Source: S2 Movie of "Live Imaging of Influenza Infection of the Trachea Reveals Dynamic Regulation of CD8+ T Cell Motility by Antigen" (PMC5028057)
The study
The authors set up the trachea of living, anaesthetised, ventilated mice as a site for intravital multiphoton microscopy, and measure how CD8+ T cells move there on different days of an influenza infection.

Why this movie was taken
It is the day 6 example in a series covering several days after infection. GFP-expressing OT-I CD8+ T cells (green), which recognise the ovalbumin peptide SIINFEKL, were transferred into C57BL/6 mice before intranasal infection with influenza X31-OVA-I, which carries that peptide. White is not explained in this caption; elsewhere in the paper it is second harmonic signal from the outer collagen sheath. Single panel: an extended-focus view from inside the trachea looking through the wall, in a 3D bounding box. Scale bar 100 µm. A colour bar labelled Time is printed without numbers; frame interval and duration are not given. The file has 198 frames, only about 36 distinct.

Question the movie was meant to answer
How do the CD8+ T cells move in the infected trachea at day 6, in speed, path shape and distance covered?

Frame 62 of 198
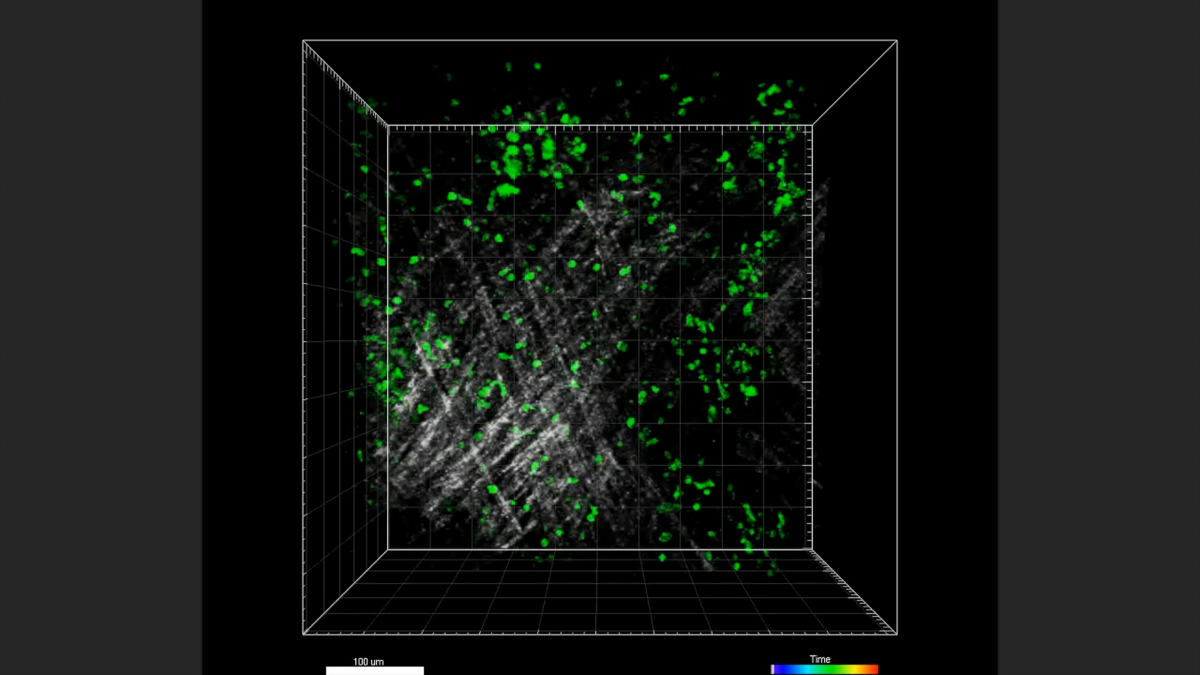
The tracheal wall at day 6 already holds a large population of virus-specific effector CD8+ T cells, with roughly two hundred GFP-positive OT-I bodies in a field about 500 µm across. Influenza replicates mainly in the airway epithelium, and infected cells can display SIINFEKL on the MHC class I molecule H-2Kb. From other work, naive OT-I cells are primed and multiply in draining lymph nodes, travel through the blood, and enter the airway wall. There they crawl by actin-driven motility, searching for infected cells to kill with perforin and granzymes.

The T cells are unevenly spread: they crowd in clumps in some parts of the wall and lie singly elsewhere, including in front of the criss-crossed collagen of the outer sheath. Clumps may mark local antigen, chemokine or entry from vessels, but neither infected cells nor vessels are labelled. This view compresses depth; the authors' rotated view of the same day 6 field puts nearly all the T cells in a curved band on the lumen side of the sheath, with only a handful among the fibres. Most cells that appear on collagen here are therefore probably nearer the epithelium.

Many cells are compact and rounded, while some are elongated and one signal over the collagen is hooked, perhaps a polarised, crawling cell or touching neighbours. Shape alone cannot establish movement. The coming frames test whether these cells range widely, follow confined paths or stay put.

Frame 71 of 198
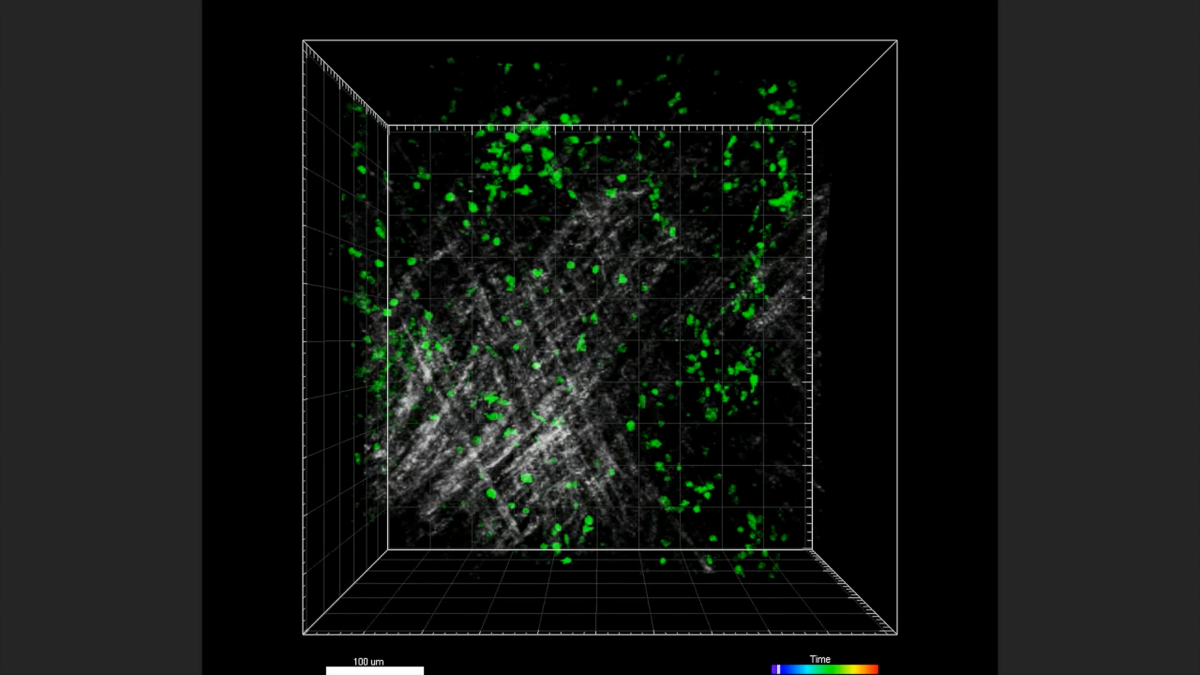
The effector T cells are motile, but unequally so: some hold position while others crawl or change shape nearby. Over the collagen, a pair of rounded cells and several isolated ones stay within about a cell diameter of where they were. The large crowd beyond the upper edge of the collagen, by contrast, loosens from a compact column into more separate cells, mostly in the second half of the interval, and the cluster on the opposite side of the wall also rearranges. Because the stationary cells and main fibres nearly keep their places, tissue drift alone cannot explain this, although the collagen signal does vary slightly.

The hooked signal breaks into separate short bodies, favouring touching neighbours over one curved cell.

Local actin-driven crawling probably drives the reshuffling. Pausing cells may be engaging antigen or adhering to matrix or stroma, but neither is labelled. The crowded regions persist, so exchange so far is mainly local; cells inside clumps cannot be matched confidently, and speed needs the missing frame interval.

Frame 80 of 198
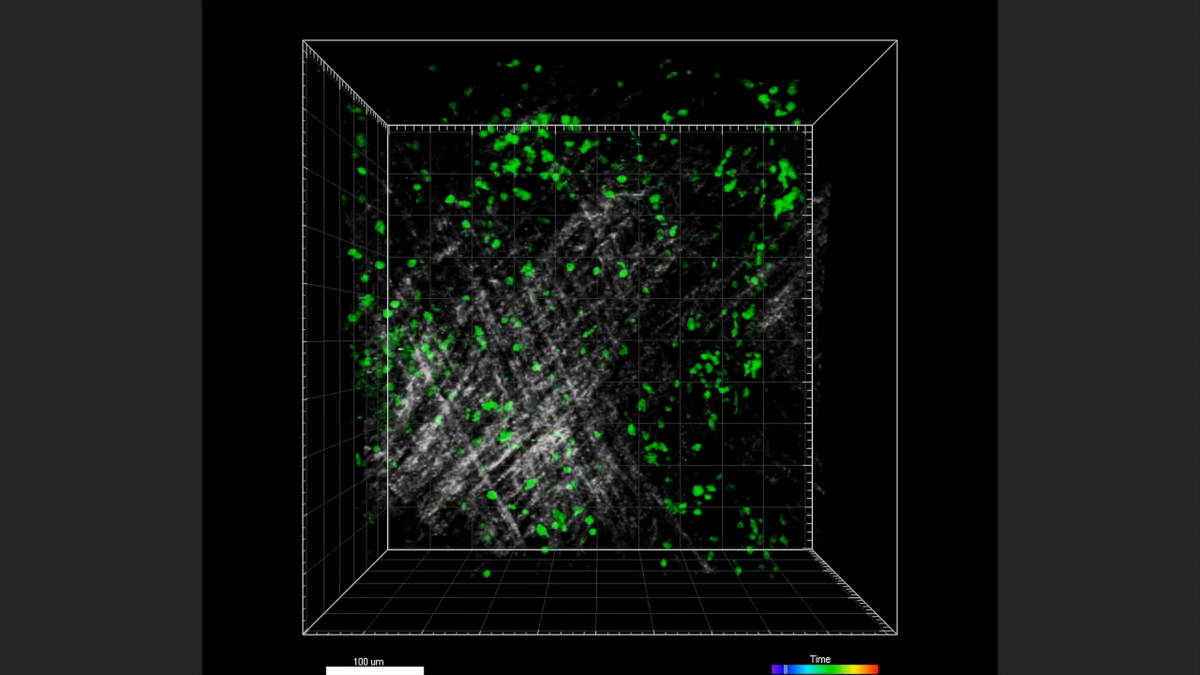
The effector T cells keep reshuffling within their neighbourhoods, with little sign of wider dispersal. In the side of the wall with little collagen signal, a loose ring of cells regroups by mid-interval into two tighter groups, while the strand of cells leading up to the far corner thins and the clump there becomes denser. Cells near the collagen edge also draw together. Local crawling probably produces these changes, perhaps with brief contacts between T cells or around shared targets, although cells crossing the imaged depth could also appear to join or vanish.

Over the upper collagen, a row of three cells stays within about a cell diameter, yet the end cell changes from compact to elongated. That suggests it is anchored but still remodelling its actin cortex; engagement with antigen or adhesion to matrix could both do this. Rounded cells lower down also stay put, so pausing persists beside active movement. Individual paths through the clumps remain ambiguous.

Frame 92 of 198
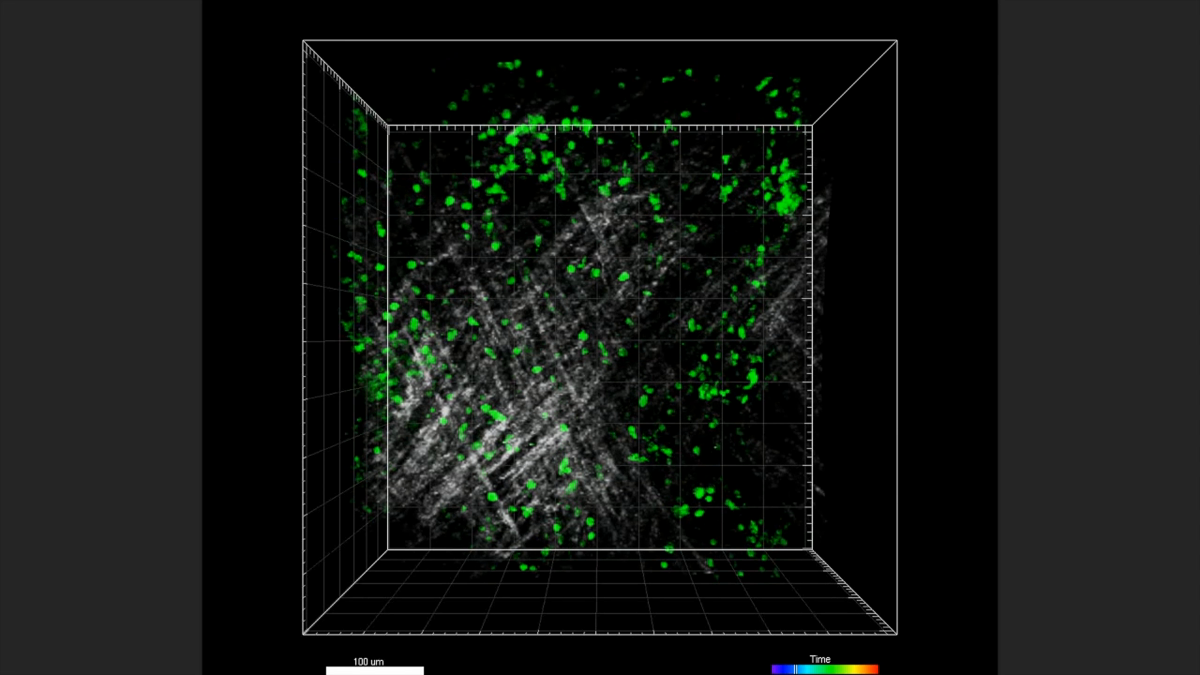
The T cells still behave as two sets at once, holding and crawling, and movers now come into contact with holders. Over the collagen, the row of three cells and a lower pair of rounded cells have kept their places relative to the tissue, which as a whole has slid about 6 µm along the field since the start. The end cell of the row has lost its elongation, so its shape change was temporary, fitting an anchored cell that probes its surroundings. By mid-interval small bodies appear against both inner row cells and are still close to them at the end, while the two holders do not move. T cells on the move can evidently reach settled ones without dislodging them.

Around them, the lower collagen group thins. A bright cluster appears just above it early on, stretches out, then lies about two cell diameters lower, which suggests short-range crawling if these are the same cells. Nearby, a tight group compacts and later elongates without leaving its site. In the low-collagen side, the loose groups draw tighter and the far-corner clump persists.

Actin-driven crawling around retention sites probably explains this. Local antigen, chemokine or adhesion could hold the cells, but none is labelled. Cells leaving the imaged depth could also account for some of the thinning.

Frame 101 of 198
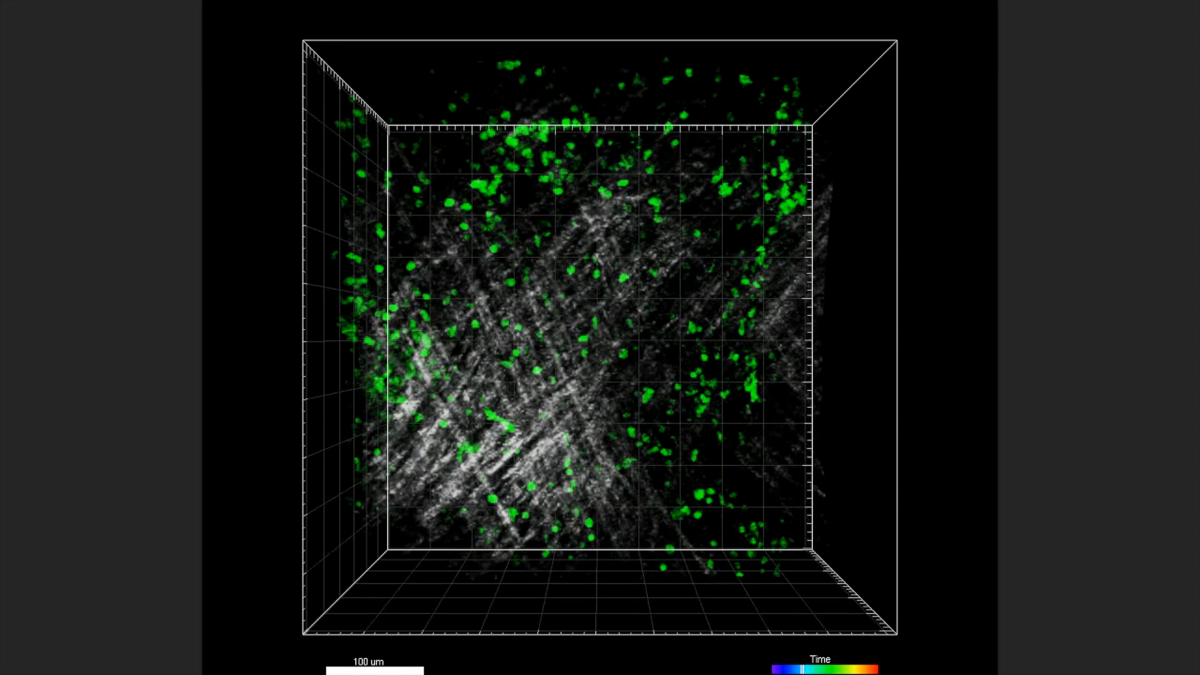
The effector T cells keep exchanging positions around sites that persist, and the groups prove looser than their locations. Over the lower collagen, the cluster that seemed to have moved downward breaks into a short string of small bodies, while a new group gathers about a hundred micrometres away by mid-interval and then fades. Nearby, the group that had compacted stretches into a thin line roughly 30 µm long, crossing the brightest fibres. That is long for one T cell, so it may be two cells in file or one strongly polarised cell.

At the edge of the upper crowd, scattered cells draw into a tight knot, whereas the far-corner clump loosens. The row of three over the collagen still holds.

Short-lived adhesion or antigen contact, alternating with actin-driven crawling, could explain groups forming and dissolving this way. Cells moving through depth could also make groups appear or fade, so these are not measured paths.

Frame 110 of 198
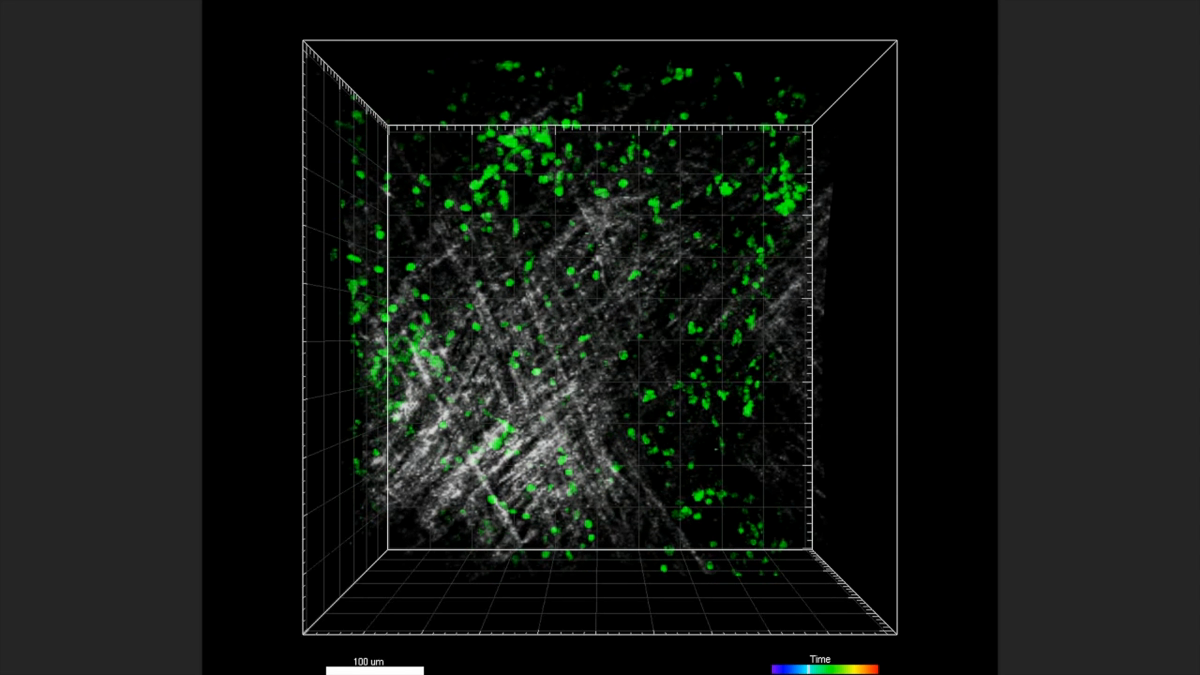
The effector T cells keep alternating between holding and crawling, and one long-term holder now starts to shift. In the row of three over the upper collagen, the two inner cells stay put while the end cell lengthens and moves away from them by about 10 µm, roughly a cell diameter, in small steps. Its neighbours did not move with it, so tissue drift is unlikely. I called this cell anchored earlier; a slow or intermittent mover now fits better.

Across the brightest fibres, the thin line becomes angled, then shows a thicker body with a thin tail. That resembles a polarised T cell, but two touching cells remain possible. The nearby group largely disperses or leaves the imaged depth.

The knot at the upper crowd's edge opens into a chain, while the far-corner clump tightens again. Weakening adhesion or antigen contact could release cells to crawl by actin-driven motility, though neither is labelled. Most singly placed cells over the collagen still barely move.

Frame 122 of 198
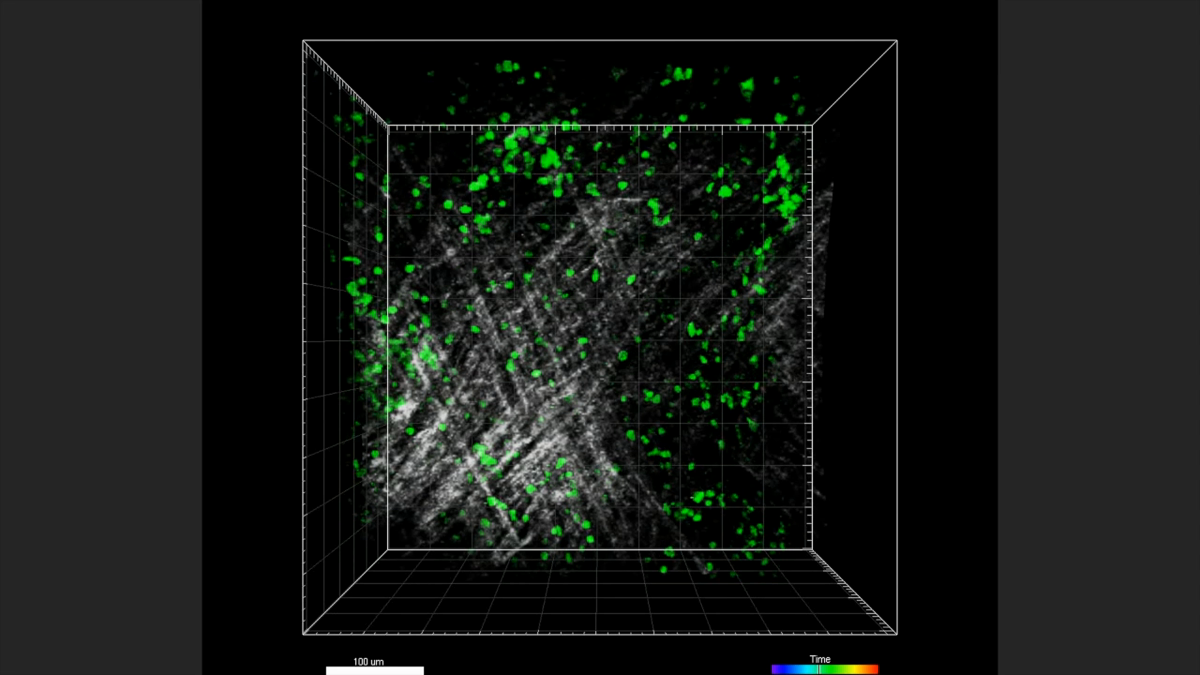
The T cells remain split between holding and crawling, and one mover gives a clear path past a holder. An elongated cell beside the row over the upper collagen crawls obliquely away from it in two steps of roughly 15-20 µm, about 35 µm in all. That brings it up against a stationary round T cell. It does not visibly settle there: in the last step the round cell stands alone in its old place and small bodies lie on its far side, probably the mover stretched out and passing on. The round cell, the inner row cells and several rounded cells lower down all hold their places, so the tissue did not carry it. Actin-driven crawling with a brief brush against another cell fits this better than arrest on a target, though no target is labelled.

Across the brightest fibres, the body with a thin tail loses the tail, shortens, shifts by about 20 µm and ends as at least two touching rounded bodies. That favours two cells over the single polarised cell I suggested, unless another cell joined it.

The upper crowd gathers a tight knot in its middle while the rest spaces out, and the strand toward the far corner thickens. Holding is also becoming commoner. Nearly three quarters of the GFP bodies now shift less than 3 µm from one image to the next, after allowing for shared tissue movement, against little more than half in the first interval.

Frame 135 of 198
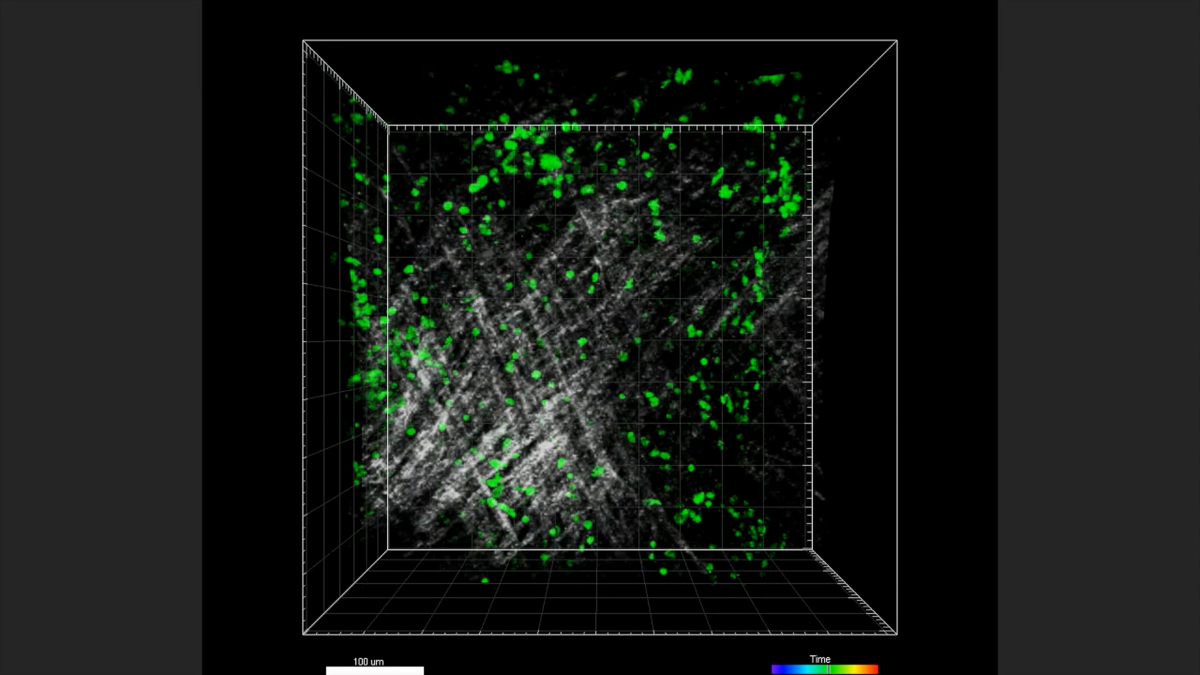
The effector T cells continue local, uneven crawling, and arrest is seen to begin as well as end. A small cell appears just below the second row cell over the upper collagen in the first step and stays beside it for the rest of the interval, so a newcomer has stopped next to a holder. Elsewhere touching groups separate. Across the brightest fibres, the group I last described as at least two cells draws out stepwise into a short string, its leading part reaching about 30 µm down toward a pair that barely moves. This further supports several cells rather than one polarised cell. At the upper collagen edge, one of two neighbours moves roughly 15 µm away while the other stays, so tissue drift cannot explain the separation.

The clump between the upper crowd and the collagen breaks early into small bodies, whereas the bright knot within that crowd persists. In the low-collagen side, several cells lengthen and regroup. Loss of brief adhesion or antigen contact could free cells for actin-driven crawling, and a new contact could stop one, though neither is labelled. Departure from the imaged depth may also thin groups.

The two inner row cells still hold; the outer one stays until the last step, then dims and shifts slightly, perhaps changing shape or depth.

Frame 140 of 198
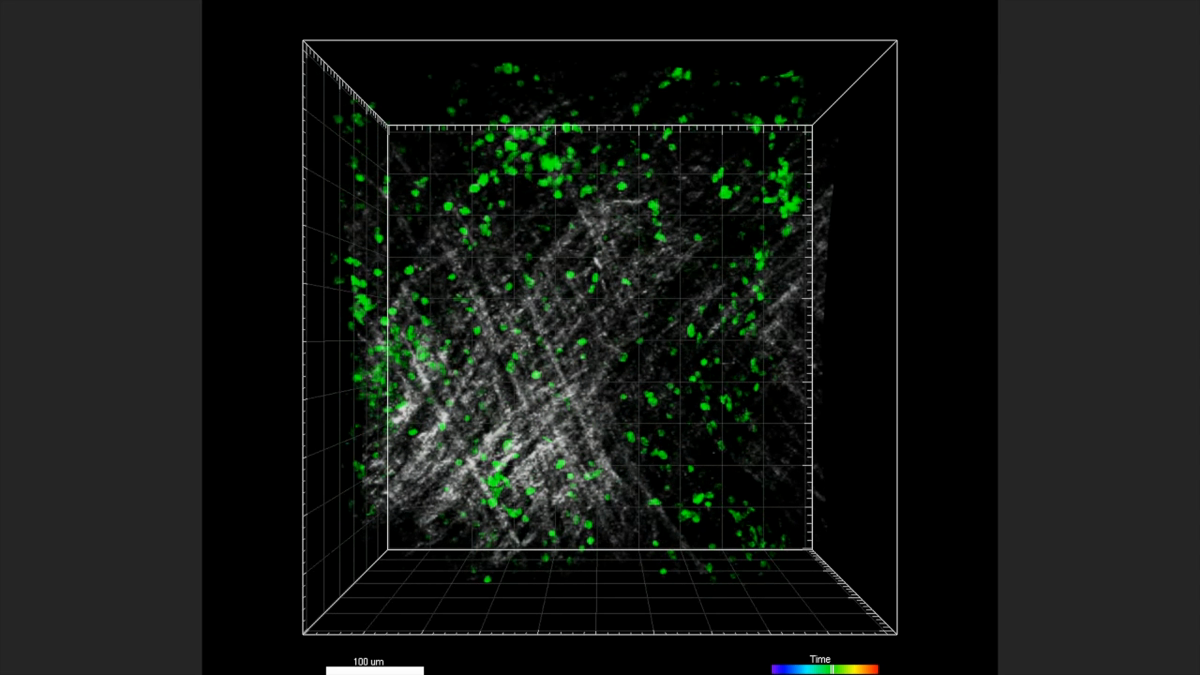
Over this short interval the effector T cells mostly hold, with a few local regroupings. Across the brightest fibres, the string that had been drawing out now thickens in its upper part, as two or three bodies merge into a compact mass, while the elongated group at its lower end shifts only about 5-10 µm. The cells are probably touching again rather than dispersing, consistent with brief contacts broken by short crawls. At the side of the wall, a loose column likewise closes into a tight, curled clump.

The outer cell of the row shifts about 5 µm back toward its neighbours and loses roughly a third of its signal. It is therefore moving or turning within the tissue, perhaps sinking away from the imaged depth, rather than simply resting. Its two inner neighbours keep their places and brightness, as do many single cells over the collagen, so the dimming belongs to this cell.

The collagen pattern also changes slightly, so a small shift in the imaged depth could contribute to the apparent mergers. Adhesion or antigen engagement could retain the holders, but neither is labelled.

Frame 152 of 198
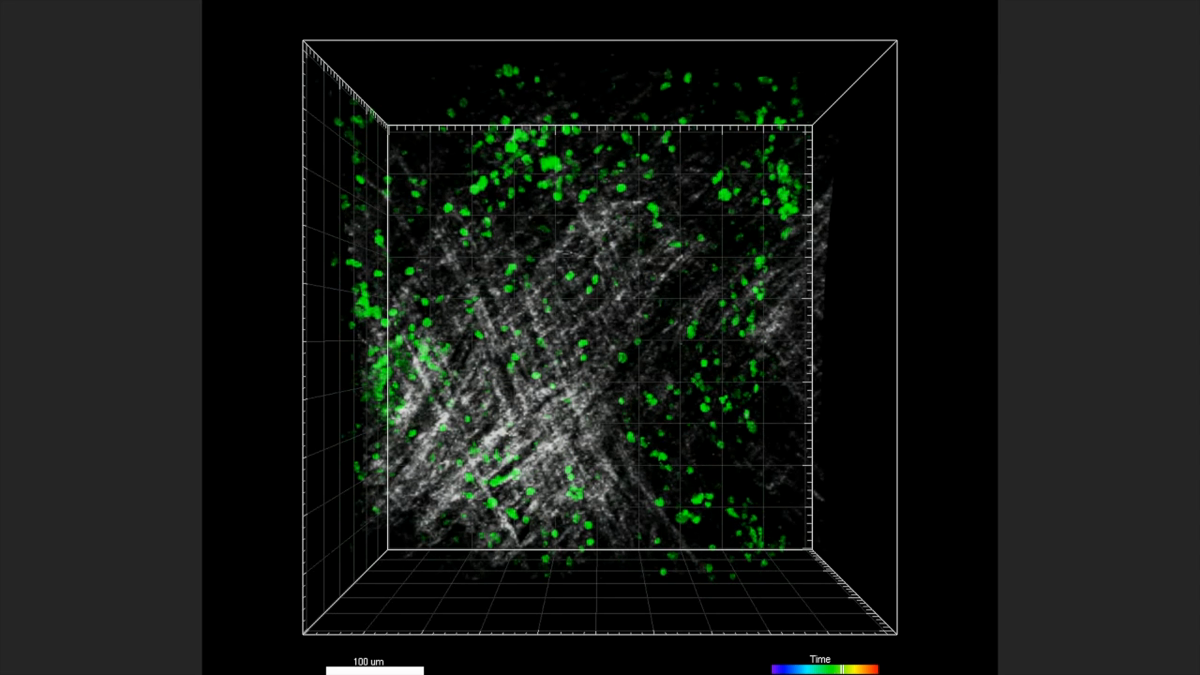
The effector T cells go on forming and breaking short-lived contacts at a few active sites while most of the population holds. Across the brightest fibres, the mass that had just compacted comes apart. It first branches, then leaves an elongated body roughly 25-30 µm long beside smaller ones. That body points the same way as the local collagen, but the two overlap only in projection, so guidance by fibres is a guess, and it could be two cells in file.

About 90 µm away, a loose group crawls some 25 µm over the interval and closes around small cells that have kept their places, ending as one compact cluster. Movers joining holders in this way could reflect shared antigen, chemokine or chance meeting.

In the row of three, the two inner cells remain in place with steady brightness, and the cell that lately stopped beside the second one is still there. The outer cell moves about 12 µm back toward them and fades to a small dim remnant. Because its neighbours do not dim, it has probably moved in depth or turned end-on rather than been lost to a change of focus, although collagen signal changes slightly too. The upper knot and far-corner clump persist.

